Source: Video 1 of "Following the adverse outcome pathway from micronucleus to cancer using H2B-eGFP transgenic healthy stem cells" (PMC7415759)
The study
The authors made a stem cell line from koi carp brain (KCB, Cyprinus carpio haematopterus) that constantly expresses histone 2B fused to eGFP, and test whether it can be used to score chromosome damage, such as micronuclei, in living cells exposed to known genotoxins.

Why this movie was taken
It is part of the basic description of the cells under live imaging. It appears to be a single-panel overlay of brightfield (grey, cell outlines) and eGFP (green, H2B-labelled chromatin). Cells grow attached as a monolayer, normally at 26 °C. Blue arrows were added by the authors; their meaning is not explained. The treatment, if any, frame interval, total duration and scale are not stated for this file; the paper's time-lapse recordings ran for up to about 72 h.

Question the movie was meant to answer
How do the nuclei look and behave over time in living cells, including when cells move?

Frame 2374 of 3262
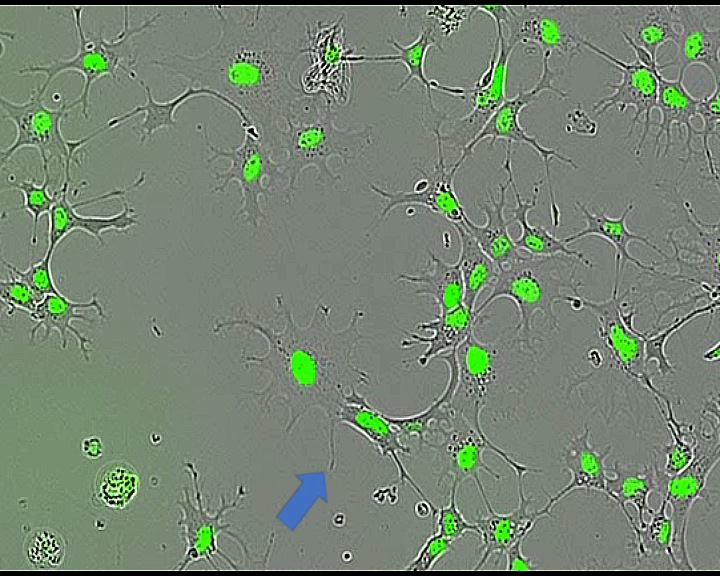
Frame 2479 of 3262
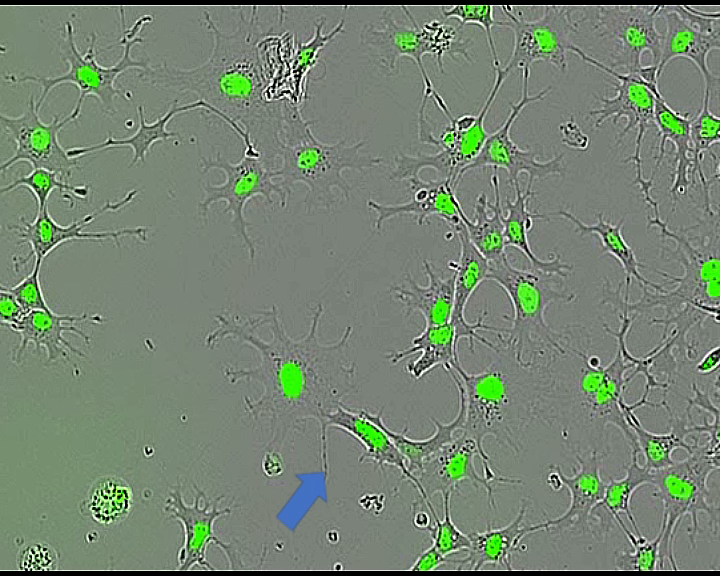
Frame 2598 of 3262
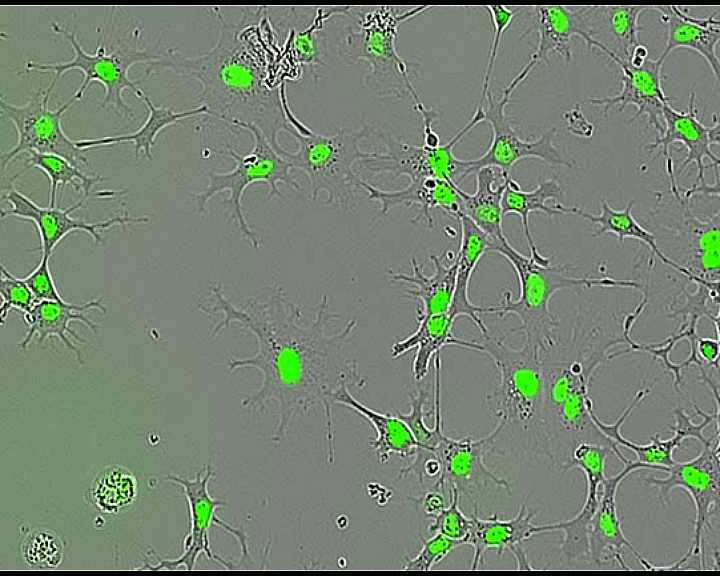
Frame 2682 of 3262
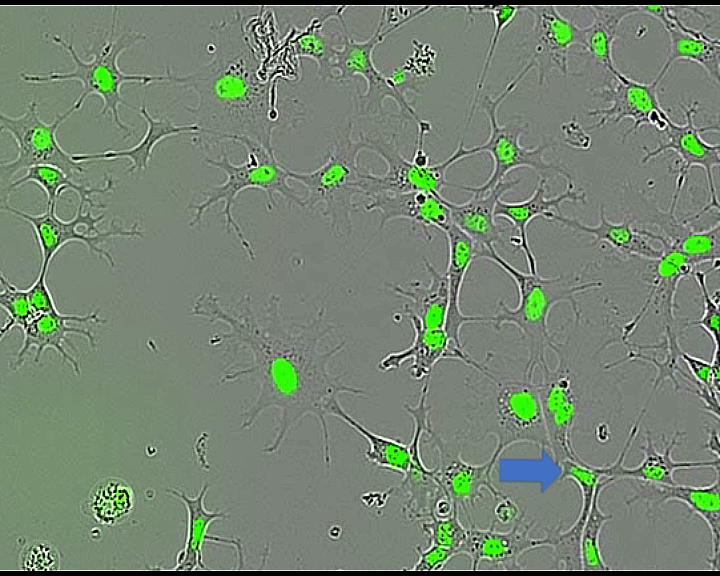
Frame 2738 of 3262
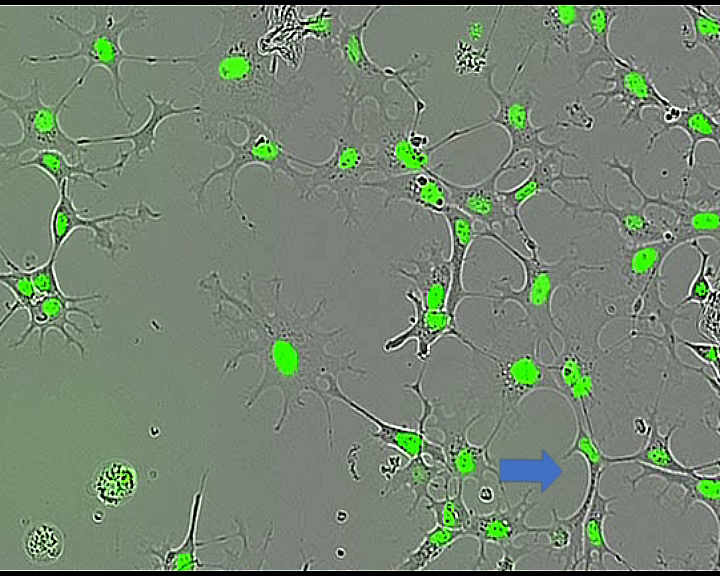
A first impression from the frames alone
A branched cytoplasmic body without visible H2B outlasts the exit of its nucleus and keeps exchanging contacts. The nucleus travels out along an arm and settles elsewhere. The branched body it left shows no H2B and is still present about 1,100 frames later, extending arms and being reached by the forked chain cell. Anucleate cytoplasts can survive and move for a time in other systems, but spontaneous formation in an untreated-looking culture would be unusual. The body may still be fed through a thin arm, which the movie cannot settle.

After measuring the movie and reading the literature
A nucleus leaves its cell's branched arms behind
In one carp brain cell the nucleus slides out of the branched cytoplasm and the empty-looking part stays active to the end of the film, but a thin strand probably still joins the two, and the same nucleus had made one earlier trip of this kind and come back.

The question is whether a carp brain cell spontaneously cast off a living piece of cytoplasm with no nucleus. First, the limit: nothing in the film can show whether the piece shares cytoplasm with a nucleated cell. That test was never made and cannot be made here.

The sight itself is real, in one cell. Between frames 2005 and 2185 the nucleus slides rightward out of a branched body and settles beyond a narrowing arm. The branched part stays to the end, about 1,180 file frames. Its green signal does not differ from background in 21 of 21 sampled frames; very dim nuclei, below the detector's floor, were not tested. It extends and withdraws arms and is touched by the forked chain cell and by an arm of the cell above. The film is not cut.

An independent cytoplast is not shown. A thick arm joins body and nucleated part until about 2557. It then thins to a beaded strand, followed by eye in most sampled frames to about 3211. Against six parallel control paths the strand is the darkest in 12 of 19 frames, but fails in 7, and its endpoints were placed by hand. So continuity is likely, not proven.

The same nucleus had done this before. It left a branched body between about 949 and 1243, reached some 100 px away, and re-entered the branch point by about 1597. Of two excursions, one returned; the second had not by the last frame. The first involved a broader arm, so it does not prove the later strand is open. A neighbour also keeps a large lobe away from its nucleus. Arm-sized cases occur in two of three other films; some of these seem to lose their link, which counts for detachment being possible.

The best reading is long-range nuclear movement within one branched cell, its arbor still tethered, at about three in four. A true cytoplast remains at about one in five. Contact with three other nucleated cells complicates either reading. No cause or motor was tested.

The authors describe nuclei squeezing through nanotube-like structures, citing this film, and their arrows accompany this cell's first trip; the passages and Figures 1 and 2 that I checked do not show or mention the nucleus-free part. Nuclei that travel and reverse within glioma cells are known (PMC3972233). What is left is one example with a large, lively lobe on a very thin strand. A cytoplasmic dye with photobleaching across the strand would settle it.

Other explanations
(a) True spontaneous cytoplast, strand only a retraction fibre or an adhesion between separate pieces: about 20%. For: the arm thins abruptly at about 2557-2581, the body stays active, 7 of 19 frames fail the strand test, small pieces elsewhere seem to detach. Against: the strand is clear again at 3085-3175 after the weak frames, and 1 earlier excursion of the same cell reversed. (b) The body has become continuous with another nucleated cell (left granular, upper or chain cell): untested, perhaps 10%, overlapping with either reading; it touches all three and brightfield cannot tell touch from fusion. (c) A separate cell with a dim, H2B-negative or out-of-focus nucleus: about 3%. The body is seen to form from the cell the nucleus left and no oval nuclear outline is visible; but dim nuclei do exist in this field. (d) Drift, compression or splice: under 2%.

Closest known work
Nearest opened: PMC3972233 (passages): C6 glioma nuclei oscillate inside elongated cells, uncoupled from cell movement and dynein dependent; it credits Szabo et al. (not opened) with 'auto-reverse nuclear migration' in glioma and primary fibroblast cells. Same: a nucleus travels far within its cell and reverses. Differs: cells forced into a bipolar shape on patterns; no branched lobe on a thin strand reported in the passages read. PMC7642122 (passages): branched cortical interneurons move the nucleus by nucleokinesis into a swelling about 13 um away; a different scale and direction. PMC7500557 (passages): artificially enucleated cells; cites work that 1D and 2D migration and polarity persist without a nucleus. Abstract openings only: PMC12341899 and PMC6841717 (enucleated amoebae migrate), PMC2645504 (cytofission model), PMC5206284 (lamellipodial fragments). What is left as new: one example in a fish brain line, with a large active lobe on a thin strand. Eight searches of titles and abstracts found no report of it.

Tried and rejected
Dim nucleus in the body: no excess green in 21 of 21 frames, though the nucleus detector had a floor of 80 so very dim nuclei were not a tested control. Splice: none. Proof of an unbroken strand: not obtained, 7 of 19 frames fail. Three-frame averaging blurred the strand through stage jitter, so single frames were used. A forked arm below the body that looked like a second free fragment stayed joined to its chain cell by a thin line. Backward tracking before about frame 451 jumps to other nuclei (area jumps from 275 to 155-507) and was not used.

